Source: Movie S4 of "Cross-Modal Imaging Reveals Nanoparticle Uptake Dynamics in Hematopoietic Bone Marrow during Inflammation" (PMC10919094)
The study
The authors inject fluorescent cross-linked iron oxide nanoparticles (CLIO-AF647) intravenously into mice and follow them in bone marrow by MRI, fluorescence imaging and microscopy. They compare healthy controls, mice given lipopolysaccharide (LPS) into a thigh muscle, and streptozotocin-diabetic mice also given LPS.

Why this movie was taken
It is the control (no LPS, not diabetic) of the set filmed 2 days after nanoparticle injection. Confocal intravital microscopy of the calvaria (skull marrow) of a living Cx3cr1-GFP/+ mouse, single panel. Green: Cx3cr1-GFP cells, which the authors call monocytes (the reporter also marks other myeloid cells such as macrophages). Red: blood vessels, labelled with anti-CD31. White: CLIO-AF647 particles. 35 frames; the printed clock runs from 00:00 to 04:49 and is labelled "s", so whether it means minutes:seconds is unclear. Methods give 1.89 frames per second. Scale bar 50 µm.

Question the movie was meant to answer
In uninflamed skull marrow 2 days after injection, where are the nanoparticles relative to vessels and GFP cells, and how much do they move?

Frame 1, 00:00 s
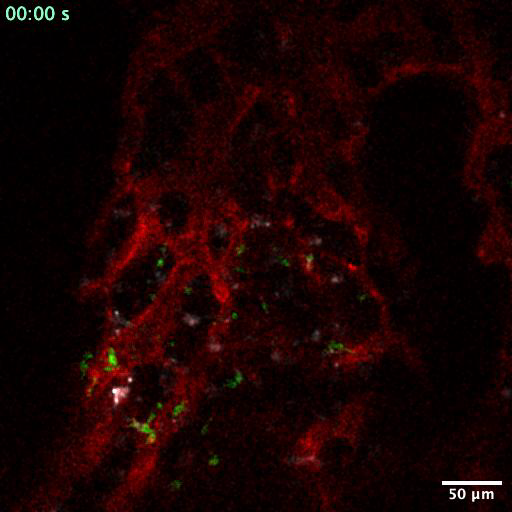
Skull marrow is a blood-forming tissue threaded by wide, thin-walled sinusoids, through which leukocytes enter the circulation and blood-borne material reaches phagocytes. Here CD31-labelled endothelium forms a branching, rejoining network around unlabelled islands, which are probably packed with haematopoietic cells carrying no reporter. The large dark areas could be bone or marrow outside the optical section.

Cx3cr1-GFP cells, monocytes and possibly some macrophages, are scattered through the lower half of the marrow. Some are small and compact; others are elongated or branched and lie along vessels, a shape that suggests crawling or tissue-resident cells, though one frame cannot show movement.

Two days after injection, the CLIO particles appear captured rather than circulating: they sit in discrete clumps, many about the size of a cell or smaller, and no vessel lumen is evenly filled. Most clumps lie in the islands or against vessel walls, with the strongest beside a sinusoid at the lower left. Few clearly coincide with GFP, so the holders may be GFP-negative macrophages or endothelium, which are known to take up such particles in other work; this frame cannot identify them. Without LPS, this is the baseline. The coming frames test whether the particle stores stay put or travel with mobile cells.

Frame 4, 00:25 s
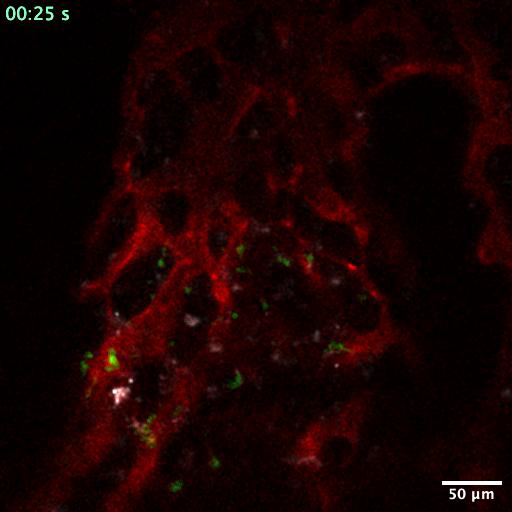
The marrow's particle stores are holding still over these 25 or so seconds, as expected if cells have captured them. The strong CLIO cluster beside the lower-left sinusoid keeps its shape and its place on the vessel, as does the clump in the neighbouring island. Free particles in flowing blood would have been swept away.

Most GFP cells also stay within a micrometre or two, so blood is not carrying them. Patrolling monocytes in other microvessels crawl at about 12 µm per minute (PMC5742122), roughly 5 µm in this time, so these cells are not visibly patrolling, though slower crawling remains possible. Along the lower sinusoid, one GFP cell fades steadily. Its branched neighbour dims and slides about 3 µm, baring particle signal beside it, and two GFP cells below shift 1–2 µm the same way, one of them brightening. CD31 and CLIO at that spot do not slide, so the markers probably caught moving tissue at different moments. The changing overlap is therefore not evidence of uptake or emigration.

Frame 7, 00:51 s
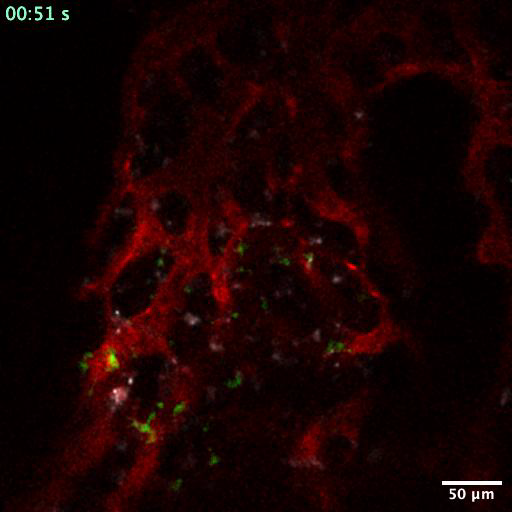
The marrow's resident cells and particle stores are still holding position; what changes is how the three markers line up. By 00:42 the branched GFP cell has slid 6–7 µm from its starting place along the lower sinusoid, and two GFP cells below it have slid about 3 µm the same way, while the CD31 vessel and pale CLIO at that spot stay put. By 00:51 all three are back, and the neighbour that had faded has returned. Cells crawling on their own would hardly leave and return in step, so brief tissue movement, perhaps breathing, that reached the markers at different moments explains this best. As the GFP cells return, the large CLIO cluster nearby dims by about a third without moving away, so its dimming is not evidence of release.

The branched cell's left arm now covers the place where pale CLIO had remained while GFP was displaced. They share a position in the plane, so contact or uptake remains open. Near the vessel on the right side of the central marrow, one GFP cell stays overlapped by pale CLIO, making it a candidate particle-bearing myeloid cell. Most other clumps remain GFP-negative.

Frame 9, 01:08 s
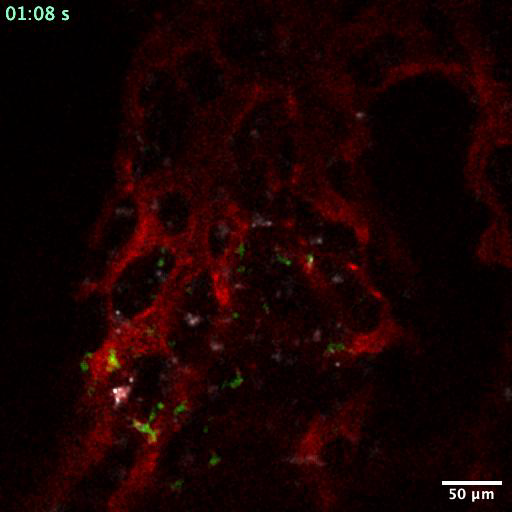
The particle store beside the lower-left sinusoid is intact: its CLIO signal recovers by 00:59 in the same place, so the earlier dimming was not release. At about 15 µm across, with several bright grains in a paler body, it would fit one macrophage holding CLIO in endosomes and lysosomes, though neighbouring cells sharing the load would look alike here. The branched GFP cell stays bright as the cluster recovers, so the opposite changes noted earlier were not a fixed pattern, and a simple rigid shift in depth cannot explain everything.

GFP cells keep their positions, but the one in the lower central marrow stretches by 01:08, extending a thin tail toward a faint CLIO clump. That could be a myeloid cell probing its surroundings or a different slice through it. A faint GFP patch over the lower-left sinusoid, seen only at 01:08, might be a passing monocyte or a cell entering focus. The overlapped GFP cell near the right-hand vessel keeps its CLIO signal, strengthening it as a candidate carrier.

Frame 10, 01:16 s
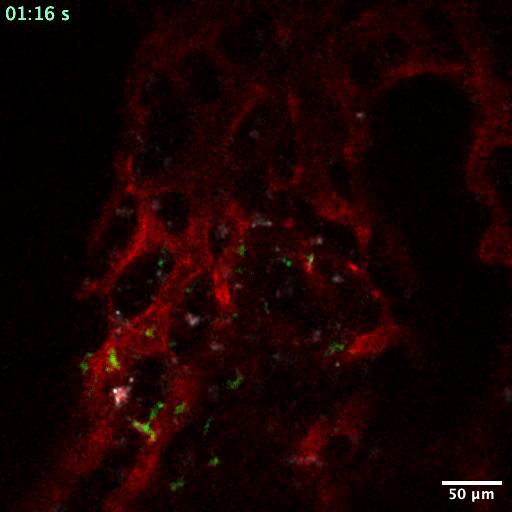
The marrow's particle stores remain fixed while the GFP cells around them change outline, as expected if CLIO is held mainly by settled cells and the myeloid cells are more restless. The bright cluster beside the lower-left sinusoid and the paler clumps in the islands keep their places.

The faint GFP patch over that sinusoid is still there, now brighter and more compact. A cell carried by flow would have gone, so I withdraw "passing monocyte": it is more likely an adherent or perivascular cell. Nearby vessel edges also sharpen, so it may simply be coming into focus.

The lower central GFP cell no longer shows its tail toward the CLIO clump and is now a dim crescent. If the tail was a probe, it was brief and left the clump in place, so it gives no evidence of uptake. Below it, a GFP dot now appears as a thin streak, either an extending process or a new slice through the cell. The candidate carrier near the right-hand vessel still overlaps CLIO.

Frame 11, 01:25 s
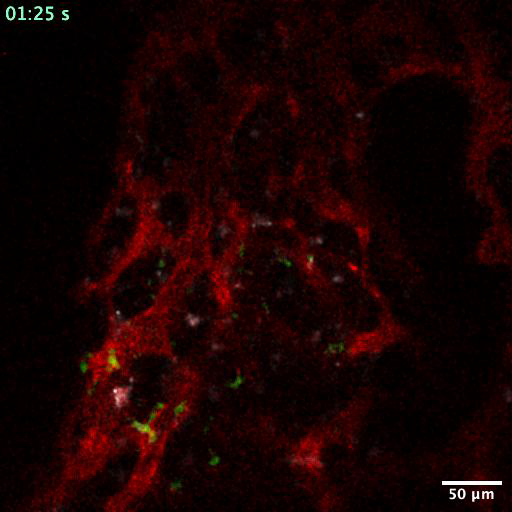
The GFP cell seen over the lower-left sinusoid at 01:08 and 01:16 is gone from the marrow's picture at 01:25. My reading of it as a settled adherent or perivascular cell is therefore weaker: a monocyte that paused on the wall for several seconds and then let go would also fit. GFP cells close by keep nearly the same brightness, which speaks somewhat against a general loss of focus, although the vessel edges around the patch have blurred.

The lower branches of the sinusoid sharpen and shift by about 5 µm in CD31, while GFP and CLIO at the same places stay where they were. The vessel and the cells were therefore probably caught at different moments of a small tissue movement, so the CD31 strand now beside the branched cell's upper arm does not establish a perivascular position. The thin GFP streak has nearly faded and the crescent-shaped cell looks more compact, but neither has travelled.

The bright CLIO cluster and its small satellite grain dim over these seconds without leaving their places, and the candidate carrier still overlaps CLIO. No store is seen moving with a GFP cell.

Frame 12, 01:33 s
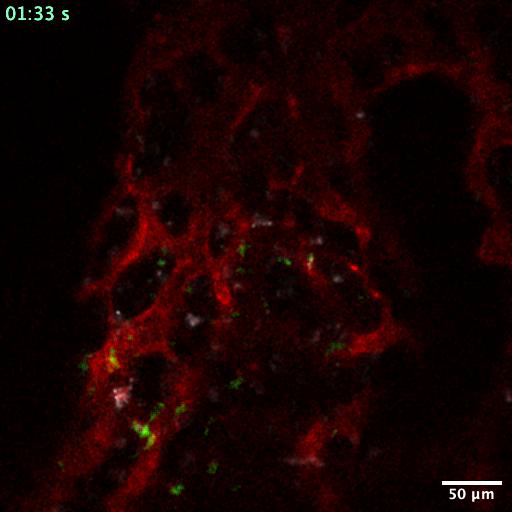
A second small GFP patch, about 5 µm across, appears over the lower-left sinusoid at 01:33, some 17 µm along the vessel from the earlier one. A monocyte briefly on the wall would fit, but GFP cells beside it dim at the same time, so a change in view is also possible.

Farther down, the two lowest GFP cells jump 4–6 µm together and the branched cell shifts about 2 µm the same way, while CD31 there does not follow and CLIO scarcely does. A shared jump in one marker fits tissue movement caught at different moments, not crawling. The branched cell's brighter body and fainter upper arm, and the pale flecks now on its left arm, should be read with that mismatch in mind: particles lie at or near this arm, but uptake is not shown.

The CLIO cluster beside the lower-left sinusoid dims further, with its satellite grain, and shifts by no more than about 2 µm; the island clumps keep their places. Island borders sharpen, and a central vessel shows a brighter rim around a darker core, probably wall around lumen.

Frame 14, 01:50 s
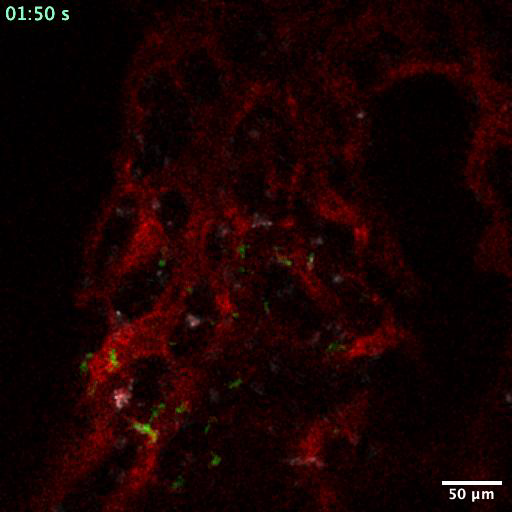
The GFP cells in a strip about 60 µm deep across the lower marrow, including the pair on the lower-left sinusoid, vanish together by 01:42 and are back in the same places by 01:50. Independent cells would not leave and return in step, and the CD31-labelled walls in that strip do not change as the cells vanish. A brief movement, probably breathing, that fell while GFP was being recorded is the likeliest cause. The two lowest GFP cells, displaced by several micrometres at 01:33, also return to their places by 01:42. Neither change reports cell behaviour.

By 01:50 the sinusoid beside the oval island looks broader and shifted by about 4 µm, and the central vessel loses its dark core, consistent with a new view of the wall rather than dilation.

The CLIO cluster on the lower-left sinusoid stays dim and sits a few micrometres from its earlier place, while the satellite grain is hard to see. No GFP cell accompanies this shift, so it does not show transport. The candidate carrier is dimmer but still overlaps CLIO, while the flecking on the branched cell is less distinct, leaving uptake there uncertain.

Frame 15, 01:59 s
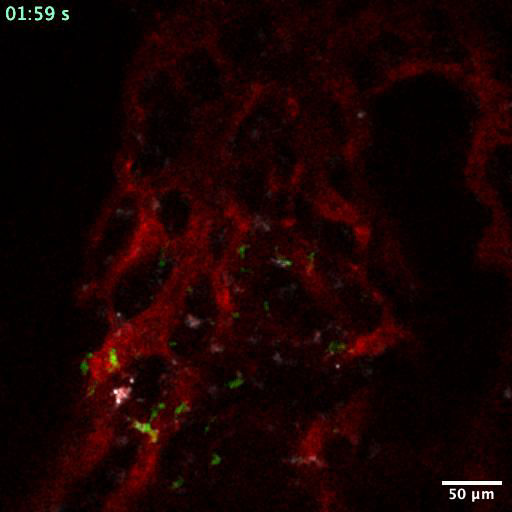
The marrow's strongest particle store proves intact: the CLIO cluster on the lower-left sinusoid, dim for about half a minute, regains nearly all its earlier brightness by 01:59 and is back in its original place, with its satellite grain distinct alongside. The dimming was therefore reversible, not release. It resolves into several bright grains, which fits particles concentrated in endosomes or lysosomes, probably in a macrophage, although no label marks those compartments. The sinusoid beside the oval island also narrows again, so its earlier broadening was a change of view rather than dilation.

The GFP cells hold their places. Of the neighbouring pair near the right central vessel, the one against the wall loses most of its CLIO overlap, while its partner, farther from the wall, gains an elongated CLIO streak. CLIO elsewhere at this level softens or fades at the same moment while the GFP cells do not shift, so the particle picture has probably moved to another depth and the swap says little about which cell holds particles. Faint clumps and one bright dot also appear in the lower central marrow; they need not be new arrivals.

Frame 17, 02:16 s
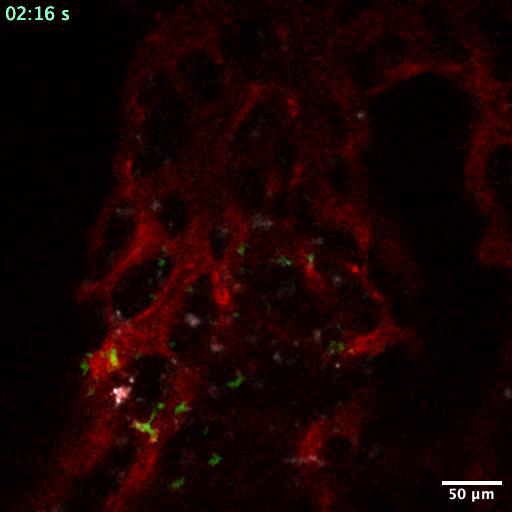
The marrow's particle stores remain anchored, while a slightly different depth seems to bring other parts of the tissue into view. The sinusoid beside the oval island now shows a brighter CD31 edge along the island and a darker strip inside, probably wall and lumen, while the broad vessel at the upper right fades. Pale CLIO clumps appear in the central islands over the same seconds, so they were probably already there rather than newly delivered. The bright lower-left cluster and its satellite grain do not move.

The branched GFP cell looks slimmer, and a thin bridge now joins its body to the upper arm. This supports one cell with processes, as in a macrophage or patrolling monocyte, although a new slice could also explain the thinning.

Near the right central vessel, the partner cell loses most of its CLIO streak while pale signal reappears on the cell against the wall. The streak was thus tied to the brief change in the CLIO view, and uptake in either cell remains unresolved.

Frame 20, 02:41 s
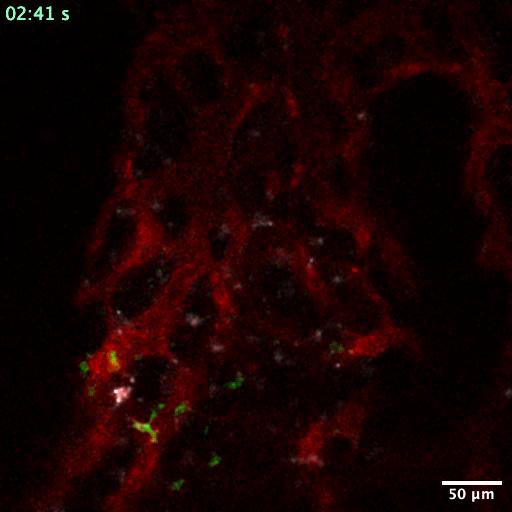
The upper central marrow loses sight of its GFP cells while its particle stores stay. Four or so GFP cells, including one in the oval island and the pair near the right central vessel, dim in place and are nearly gone by 02:33, with no sideways path out. All GFP in that part of the marrow goes, whereas the lower GFP cells, including the branched one, keep their shape and position, which argues against bleaching and against several cells leaving together. The CD31 walls around the oval island blur and shift by a few micrometres over the same seconds, while CLIO there does not shift. The tissue probably moved in that part of the field, with the markers sampling it at different moments.

Against the right central vessel, a small CLIO grain remains where the GFP cell has faded. Because the markers do not follow the movement together, the grain's persistence neither supports nor excludes it lying inside that cell. The lower-left cluster and its satellite grain are unchanged.

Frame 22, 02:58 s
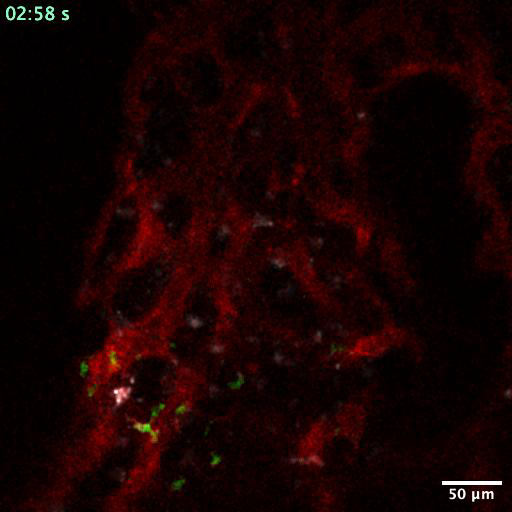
The marrow's main particle stores stay anchored for another 17 seconds, while the central islands seem to be sampled at a slightly different depth. A CLIO clump on the upper border of the central island brightens in place over both steps as the island's interior darkens. Meanwhile paler clumps to its right fade, and the nearby vessel segment loses its sharp CD31 edges. Opposite changes without any travel fit stores at different depths better than transfer between cells.

The small grain against the right central vessel has now nearly faded too, about 25 s after the GFP cell there. A CLIO grain on the edge of the oval island, far from that cell, fades over the same seconds, so this loss belongs to the region and says nothing about whether the cell carries particles.

Faint GFP specks reappear in the oval island at 02:50 and are gone again by 02:58, so those cells probably lie just outside the plane. The crescent-shaped cell becomes more hooked, and the branched cell's upper arm thickens as its lower arm shortens. Slight process movement is possible, but neither cell body relocates, and the lower-left CLIO cluster is unchanged.

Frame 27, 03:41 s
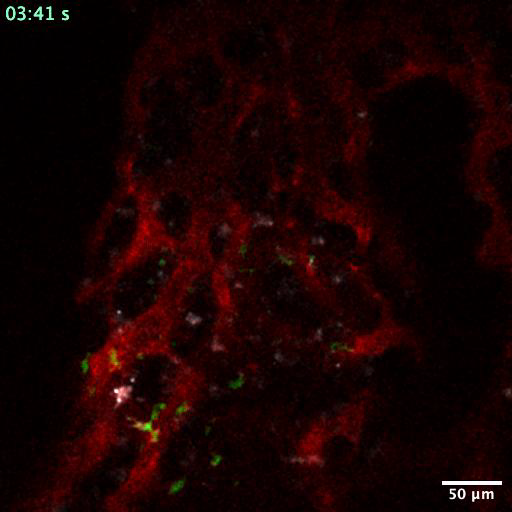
The upper central marrow regains its GFP cells at their old sites: those in the oval island and near the right central vessel reappear together by 03:15, after about 40 s mostly out of view. Separate cells would hardly return in step to the same places, so this strengthens the view that they stayed put while the tissue shifted. The CLIO grains of the same region follow later: those on the oval island's edge and against the right central vessel stay lost until 03:32 and return together by 03:41, when the central vessel branch and nearby island borders sharpen. No cell needs to have brought them.

This lag limits what overlap can show. On the upper border of the central island, a CLIO clump overlaps the returning partner cell from 03:15 to 03:32, then largely fades by 03:41 as the other grains come back, while thin GFP remains. Particles and cell therefore probably lie at different depths. Against the right central vessel, the cell and its CLIO grain are again seen at the same spot by 03:41, as they were before the movement, so that cell remains a possible carrier, without demonstrated uptake.

The lower-left cluster stays fixed.

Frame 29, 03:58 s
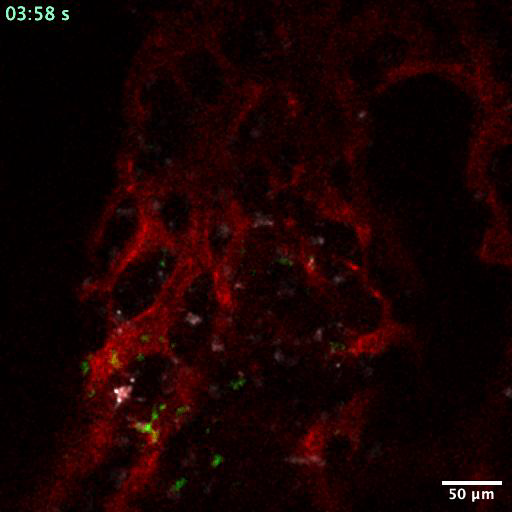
The lower-left sinusoid may have gained GFP cells on or just over its wall. Two patches, about 7 and 4 µm across, lie over the vessel below the oval island by 03:58; the larger was absent at 03:49 and the smaller was only hinted at. A third, at the vessel's lower edge, strengthens where faint GFP already showed. Monocytes settling on the endothelium would fit. The oval island's border and the thin CD31-labelled vessel on the right sharpen over the same seconds, so resident cells coming into focus are also possible, but the large GFP cell already on this sinusoid does not brighten, which gives that explanation less support. Whether the patches persist or move will help separate the two.

Above and to the right, two small GFP signals beside the central vessel fade in place, the branched cell's upper arm thins and its neighbour dims, again without travel.

The CLIO stores do not follow these changes. The lower-left cluster and island clumps keep their places, and the new GFP patches show no clear CLIO. Against the right central vessel, CLIO still overlaps a GFP cell, so that carrier remains plausible but unproven.

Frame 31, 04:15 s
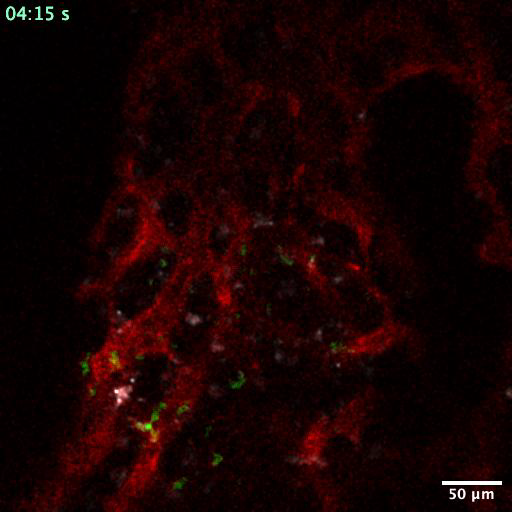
The larger of the two GFP patches on the lower-left sinusoid does not last: it is gone by 04:06 with no visible path. The smaller one holds its place at 04:06 and only fades by 04:15, while the signal at the vessel's lower edge dims and returns in place. The larger patch vanishes while the large GFP cell on the same sinusoid stays bright, so a monocyte briefly touching the wall is plausible. The oval island's lower border blurs as it goes, however, and a depth change is not excluded.

The branched GFP cell, its neighbour and a cell below all dim at 04:06, and the cell below is displaced by about 3 µm; all recover by 04:15 with much the same positions and shapes. CD31 and pale CLIO at the branched cell do not move with them. As at 01:42, a short tissue movement caught only in GFP is likelier than coordinated behaviour. One small GFP signal beside the central vessel also returns to its old site.

The lower-left CLIO cluster stays bright throughout. The crescent-shaped cell becomes more hooked, with pale signal at its tip: possible contact with CLIO, not demonstrated uptake.

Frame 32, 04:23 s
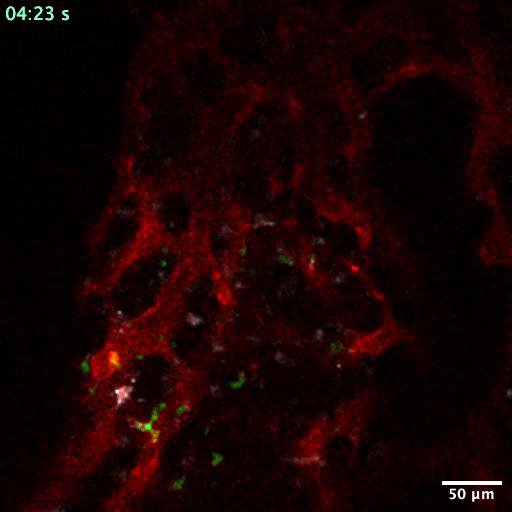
The large GFP cell on the lower-left sinusoid stays in place, while CD31 signal strengthens across it and along the adjoining wall. That closer overlap fits a cell pressed against, or just over, the endothelium. The view through the wall may simply have changed, and monocytes can themselves carry CD31, so attachment or crossing remains unproven. This cell has held the same spot since 00:00, apart from a brief loss at 01:42, which favours a settled cell over one carried by flow.

The smaller of the two GFP patches on the vessel below the oval island, faint at 04:15, is back at the same spot about as bright as at 03:58, so it is probably part of a cell that stayed. The larger one has not returned although the oval island's lower border is sharp again. This weakens the depth explanation for that one and keeps brief monocyte contact possible.

The branched GFP cell keeps its arms, and the crescent-shaped cell is a little less hooked but retains pale signal at its tip. The lower-left CLIO cluster and its satellite grain remain anchored, with no transfer to either cell visible.

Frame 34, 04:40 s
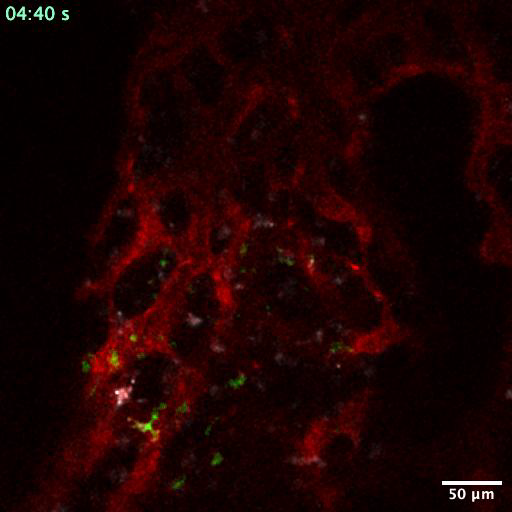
A compact GFP cell or cell fragment, about 8 µm across, appears over the sinusoid below the oval island by 04:40, within about 10 µm of the larger patch of 03:58 and almost exactly where the small one showed at 01:33. It was all but absent at 04:32 and shows no approach path. The borders of the oval island and its right-hand neighbour sharpen and extra GFP specks show inside the oval island, so a resident cell coming into focus is possible. However, the large GFP cell and the two smaller GFP signals on the same vessel change little, which makes a monocyte catching on the wall at least as likely.

The large GFP cell on the sinusoid stays put, but its CD31 overlap weakens steadily, undoing the change I noted at 04:23. That overlap was therefore probably a matter of viewing depth, not evidence of attachment or crossing.

The branched cell's upper arm breaks into dimmer pieces without its body moving. The lower-left CLIO cluster and its satellite grain remain anchored, and the new patch carries no clear CLIO. The GFP cell against the right central vessel still overlaps its particle signal.

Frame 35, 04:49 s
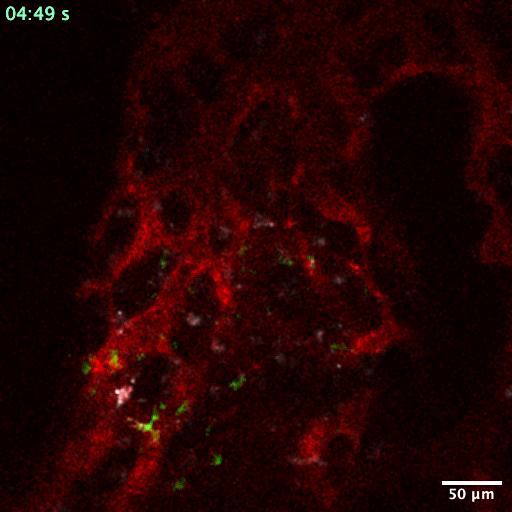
The compact GFP patch over the sinusoid below the oval island is gone by 04:49 after appearing only at 04:40. It is the fourth to come and go along this stretch without a visible path, after 01:08–01:16, 01:33 and 03:58. Brief monocyte contact with the wall remains possible, particularly as the other GFP signals on this vessel and GFP inside the oval island persist. The island's left border softens, but CD31 signal is raised and grainier everywhere in this frame, so that is weak evidence of a depth change.

The large GFP cell on the sinusoid stays put. The branched cell keeps its place and its neighbour brightens, without either travelling. A CLIO grain sharpens on the vessel edge below the oval island where paler signal already lay, so it need not be a new arrival.

Over the whole recording, the uninflamed marrow keeps its main CLIO stores anchored in islands and beside vessels, with only about a tenth of the bright particle area overlapping GFP. This fits capture mainly by settled GFP-negative cells, probably macrophages or endothelium. The GFP cell against the right central vessel and the left arm of the branched cell are the best candidate carriers, but no uptake, transfer or sustained migration was demonstrated.

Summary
Sinusoids thread the skull marrow, separating islands probably filled with unlabelled haematopoietic cells, while phagocytes and endothelium can capture blood-borne particles. Two days after injection, CLIO sits in discrete stores within islands and against vessel walls, with no sign of an evenly filled lumen. The strongest store, about 15 µm across beside the lower-left sinusoid, stays from 00:00 to 04:49. It ends about 3 µm from its start, and nearby GFP cells shift 1–2 µm the same way, so the tissue probably drifted. Its dimming at 00:51, and again from 01:16 to 01:50, reversed in place.

Cx3cr1-GFP cells also keep their sites. Groups of them slide together or vanish and return (00:25–00:42, 01:33–01:42, 02:33–03:07, 04:06) while CD31 and CLIO at the same places often do not, and those markers shift at other times (CD31 at 01:25, CLIO at 01:42–01:50). Tissue movement, probably breathing, reaching each marker at different moments explains this better than cell behaviour. Compact GFP patches come and go over one sinusoid stretch (01:08–01:16, 01:33, 03:58, 04:40), so brief monocyte contact remains possible. The uninflamed marrow otherwise looks settled over these minutes.

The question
The movie answers this partly. Location is fairly clear at 00:00, 02:16 and 04:49: CLIO lies in islands and along vessel walls, with only about a tenth of its bright area overlapping GFP. The main stores show no lasting travel beyond a few micrometres of probable drift. No GFP cell is seen carrying particles away. The clock steps of 8.5 s equal 16 scans at the stated 1.89 per second, so it most likely reads minutes and seconds. Patrolling monocytes elsewhere crawl at about 12 µm per minute (PMC5742122), which would be over 50 µm in this time; none of the lasting GFP cells does this.

Which cells hold CLIO is unresolved. The GFP cell against the right central vessel overlaps CLIO at 00:00, 01:16, 03:58 and 04:49, but one plane cannot separate uptake from contact, and overlap changes while the markers are out of step mean little. Movement slower than about half a micrometre per minute is not excluded. Without the LPS and diabetic movies, inflammation's effect cannot be judged.

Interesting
The lower-left sinusoid has one exceptionally strong, grainy CLIO store without clear GFP. A perivascular macrophage with low Cx3cr1 expression could be concentrating particles in lysosomes, though several cells or endothelium could share the load. I am moderately sure the holder is GFP-negative. Staining for F4/80, CD169, LAMP1 and an endothelial marker, with z-stacks, would test this.

GFP patches 5–8 µm across appear four times over the same sinusoid stretch, three of them while nearby GFP cells change little. That could be a favoured site for monocytes to pause; confidence is low to moderate, because no approach or departure was seen. Rapid z-stacks with a lumen dye and all markers recorded together would separate pausing in blood from depth shifts, and blocking adhesion would test the mechanism.

The branched GFP cell keeps its position beside the lower sinusoid, and pale CLIO lies at its left arm. That CLIO stays where it is when the GFP picture slides away (00:42, 04:06), so it is a real particle store rather than stray GFP signal. The cell may be a resident macrophage sampling CLIO. Residency is moderately likely; uptake is uncertain. Hours-long three-dimensional imaging and electron microscopy of the same cell could tell.

